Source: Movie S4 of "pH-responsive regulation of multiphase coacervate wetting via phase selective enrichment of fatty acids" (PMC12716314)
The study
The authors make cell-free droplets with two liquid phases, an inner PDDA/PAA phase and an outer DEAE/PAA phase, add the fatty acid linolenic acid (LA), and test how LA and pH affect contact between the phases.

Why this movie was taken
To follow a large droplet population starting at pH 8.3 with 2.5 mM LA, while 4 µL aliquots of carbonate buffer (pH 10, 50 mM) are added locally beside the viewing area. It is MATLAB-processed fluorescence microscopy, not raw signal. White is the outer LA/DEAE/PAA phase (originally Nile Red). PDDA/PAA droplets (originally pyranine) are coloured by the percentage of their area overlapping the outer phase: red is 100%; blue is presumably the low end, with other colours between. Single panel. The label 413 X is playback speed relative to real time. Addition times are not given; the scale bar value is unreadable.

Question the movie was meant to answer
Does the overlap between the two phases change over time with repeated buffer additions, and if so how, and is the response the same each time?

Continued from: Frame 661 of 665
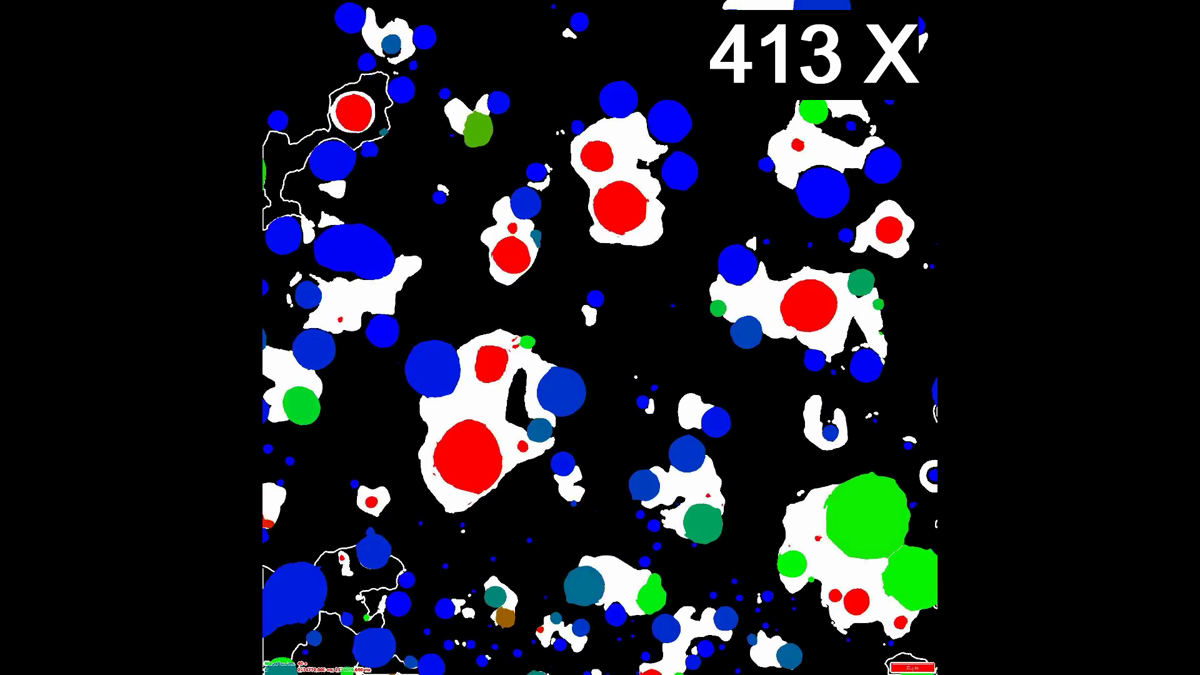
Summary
Two PAA-based coacervates exchange contact as interfacial tensions shift: the LA/DEAE/PAA phase either wraps PDDA/PAA cores or expels them to its rim, mostly still attached. Times are frame numbers. The blurred clock restarts at about frames 57, 79, 191, 251, 375 and 465, so this is seven recordings joined, with unrecorded pauses; apparent jumps at these joins have no known speed.

The population starts engulfed (1), coarsens and dewets (to about 53), and re-engulfs (57–79). Further expulsions follow at 83–97, 199–221, 259–277 and by 375, and further re-engulfments are evident by 191, from 229 to 259 and from 301 to 371. After 375 exposure spreads to the right-hand clusters, and broad wetting does not return.

Each expulsion is probably the response to base, and each slower re-engulfment the recovery. The study's companion movies describe dewetting after alkaline buffer and re-wetting as CO2 lowers the pH. In double emulsions, three interfacial tensions set whether one liquid engulfs another (PMC6189964). Alkali could discharge DEAE, raising tension between the coacervates, while deprotonated LA could lower the PDDA/PAA–solution tension; neither is measured here. Fusion of cores and outer-phase bodies remodels the population, so cycles do not restore its initial arrangement.

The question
Yes, overlap changes repeatedly and reversibly, but the response is not identical. I count five expulsions and four broad re-engulfments. Where the onset was recorded, contact collapses within one or two minutes, while recovery takes several minutes or more.

Exposed periods differ greatly, from about 20 minutes (second) to several minutes (third). Recovery starts on the right in the second and fourth re-engulfments but not the third. Peak coverage falls by the fourth, where large rim droplets stop at partial overlap. A possible fifth recovery (465–529) is weak and local to the lower right; its central part follows a brightening of the Nile Red signal.

Addition times and local pH are unreported, so expulsions cannot be firmly matched to doses, nor fatigue separated from lingering base. Hollow outlines give false low overlap, and projection can mimic engulfment.

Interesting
1. The LA/DEAE/PAA phase may stiffen. Among exposed states, its bodies become less convex: rounded at 97–147, less so at 221–277, notched and angular from 461 to 661, while two PDDA/PAA cores still fuse. Gelation, pinning to the glass, vacuoles or LA restructuring could explain this and the failed last recovery; the study reports fatigue after three cycles with oleic acid. Moderate confidence in the shapes, low in the cause, since thresholding contributes. Test with FRAP and microrheology of both phases over cycles, and passivated glass.

2. Tiny isolated PDDA/PAA droplets become more detectable with expulsions (87–91, 199–203, 259–267) and are abundant from 371. They may condense from polymer redistributed by base. Low confidence; many are already faintly visible in the companion fluorescence, and shedding or focal drift remains possible. Test with raw confocal stacks and polymer measurements in the solution.

3. Wetting depends on size and history. Large rim cores often close late, and those keeping broad contact can re-engulf first (341). This could reflect slow transport, pinning or hysteresis. Moderate confidence. Test single droplets of known size under uniform pH ramps.

